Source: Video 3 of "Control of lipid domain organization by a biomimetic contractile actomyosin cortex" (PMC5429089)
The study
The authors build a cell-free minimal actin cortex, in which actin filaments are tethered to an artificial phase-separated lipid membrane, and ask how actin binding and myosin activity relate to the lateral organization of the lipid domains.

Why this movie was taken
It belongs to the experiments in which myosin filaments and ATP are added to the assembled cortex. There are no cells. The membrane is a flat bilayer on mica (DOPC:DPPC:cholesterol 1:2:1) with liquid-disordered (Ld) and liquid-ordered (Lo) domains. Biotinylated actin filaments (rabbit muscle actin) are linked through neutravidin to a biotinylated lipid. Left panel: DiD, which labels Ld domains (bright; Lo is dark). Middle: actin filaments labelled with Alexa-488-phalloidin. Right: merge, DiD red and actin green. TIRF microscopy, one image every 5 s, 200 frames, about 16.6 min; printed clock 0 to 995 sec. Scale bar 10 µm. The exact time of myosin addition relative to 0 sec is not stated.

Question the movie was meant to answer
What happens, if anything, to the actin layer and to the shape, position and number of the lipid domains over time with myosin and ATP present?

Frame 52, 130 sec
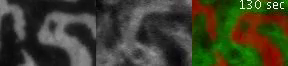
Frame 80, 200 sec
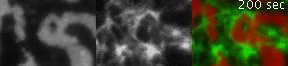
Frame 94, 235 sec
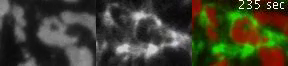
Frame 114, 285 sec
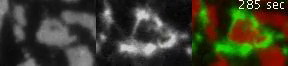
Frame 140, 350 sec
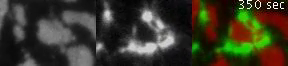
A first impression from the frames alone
The Ld domain seems to template the contracting network, which becomes a loop around it. Seen: from about 140 sec actin condenses into an arc along the Ld border, and by 255-285 sec nodes and taut strands form a nearly closed loop around the domain. Filaments are tethered mainly over Lo, so an Ld patch is a hole in the network. Inference: contraction around such a hole would produce a purse-string, so the membrane pattern would direct actin architecture as well as being remodelled by it. The background asks mainly about actin acting on domains; this is the reverse half of the loop.

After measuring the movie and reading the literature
Contracting actin keeps a fading membrane-domain imprint
The actin loop around the hook-shaped lipid domain is real, but it mostly borders a hole that the domain kept in the actin before contraction; in the one wide field that could be tested, such holes are largely gone within six minutes, and the survivors keep a weakening imprint of the starting lipid pattern.

Missing first: no movie here has a uniform membrane or an Ld-preferring anchor, and myosin is not imaged. Cause is therefore untested.

What is seen. The first reader described the actin correctly. An arc along the hook's border is present by 115-140 s, and nodes and strands then nearly close around the head. Ridge coverage around this one domain rises from 0.57 to 0.81 at 285 s and 0.90 at 330 s. Saturation and cross-talk do not explain it.

What it means. The alternatives are a purse-string built on the domain, or the rim of a hole already there. Actin is excluded from Ld at 0 s, and the hook is then already an enclosed void; the paper's Fig 2C shows such holes without myosin. The loop does not tighten evenly. A quarter to a third of it lies over initial Ld, where the neck parts, and it then opens on the left and collapses into a one-sided mass.

The wider field. Videos 3 and 4 are crops of Video 1, so this is one specimen. Of 11 compact Ld domains there, all 11 have less border coverage at 255 s than at 0 s, and alignment with the initial border falls from 0.20 to null. Enclosed voids go from 40 to 48 at 140 s, then to 21 and 3 at 255 and 350 s. The early rise is against a simple loss: contraction first closes a few more Ld-centred voids, and coverage rises briefly in 2 of 11 domains. The gain does not last.

An imprint remains. At 255 s, 30 of 38 voids lie mostly on initial Ld, against 14.0±2.9 by chance; at 350 s, 14 of 24 against 8.5±2.2. Final clusters mildly avoid it, 15 of 50. Video 2 has too few voids to confirm this, and its actin becomes more peaked at the current border. In Video 3 too the loop fits the current border better than the initial one, so actin also moves the border.

In one monolayer field, domain interiors empty more than rims, but ridges there are not border-aligned.

In print. The source reports Lo partitioning, foci near boundaries, impeded contraction over Ld and myosin-free alignment. What remains new is only the measured decay of the imprint, in one field.

Verdict. Observation confirmed. "Ld templates the network" is supported as inherited exclusion; a purse-string is not supported.

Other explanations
1. Active purse-string set by the Ld border (about 15%). For: hook ridge coverage 0.57 to 0.90; voids rise 40 to 48 early, all on Ld. Against: 11 of 11 compact domains have less border actin at 255 s; hook radius stays 15-18 px; it opens on the left and collapses to one side; 25-31% of the ridge lies over initial Ld. Myosin and tension are not measured.
2. Chance ring of nodes (about 10%). For: mean coverage of the 11 domains is at the shifted-mask null by 235-255 s. Against: 30 of 38 voids at 255 s lie mostly on initial Ld against 14.0±2.9 by chance; 15 of 50 final clusters lie in initial Ld, 30% against null 42±6%.
3. Reversed causation, actin shapes the domain (about 5% as sole cause, but it contributes). For: the ridge fits the current border (54-69%) better than the initial one (38-46%). Against: exclusion precedes contraction.
4. Imaging artefact (under 1%): checks.

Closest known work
Nearest: PMC5429089 (source, opened). Same: actin in Lo, holes over Ld without myosin (Fig 2C), foci near boundaries, impeded contraction over Ld, alignment round monolayer domains. Left as new: only the measured persistence and decay of the void imprint, in one field.
PMC3545444 (opened, keyword passages): same lab, bilayer-tethered actin compacted into foci by myofilaments; same end state; no lipid domains or loops in the passages read.
PMC3957580 (opened, keyword passages): bilayer-bound actin organizes lipid phases, the forward direction; "myosin" returned only a reference.
PMC9678364 (abstract only): simulated actin rings, no lipid template. PMC12324453 (abstract only): membrane composition and Rho/F-actin patterning in an artificial cortex, a different system. Köster 2016 and Arumugam 2015, cited by the source, not opened.

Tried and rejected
Void thresholds of 0.9-1.1 missed the hook loop and were replaced by 0.4-0.8; with the high ones, voids were near or below null at several times, for example Ld 0.11 against 0.41±0.12 at 140 s (1.1) and 0.45 against 0.44±0.18 at 235 s (0.9). First polar centre was wrong, redone. Video 4 as a repeat rejected: same field. Video 2: alignment S 0.27 (null SD 0.14) at 0 s to 0.11-0.17 (SD 0.11-0.13) at 125-200 s shows no gain. Its profile against the current border does sharpen, peak 1.24 to 1.47 with less actin far from the border, and this goes against a pure loss of border actin. Video 2 voids on Ld 4 of 4 at 0 s, 4 of 5 at 75 s, 3 of 6 at 100 s, threshold 0.5: too few. Video 8 field-wide alignment shows no border alignment (S -0.04 to -0.14), against a rim of aligned filaments; per-domain rim/interior rises in most measured domains, two of which merge.

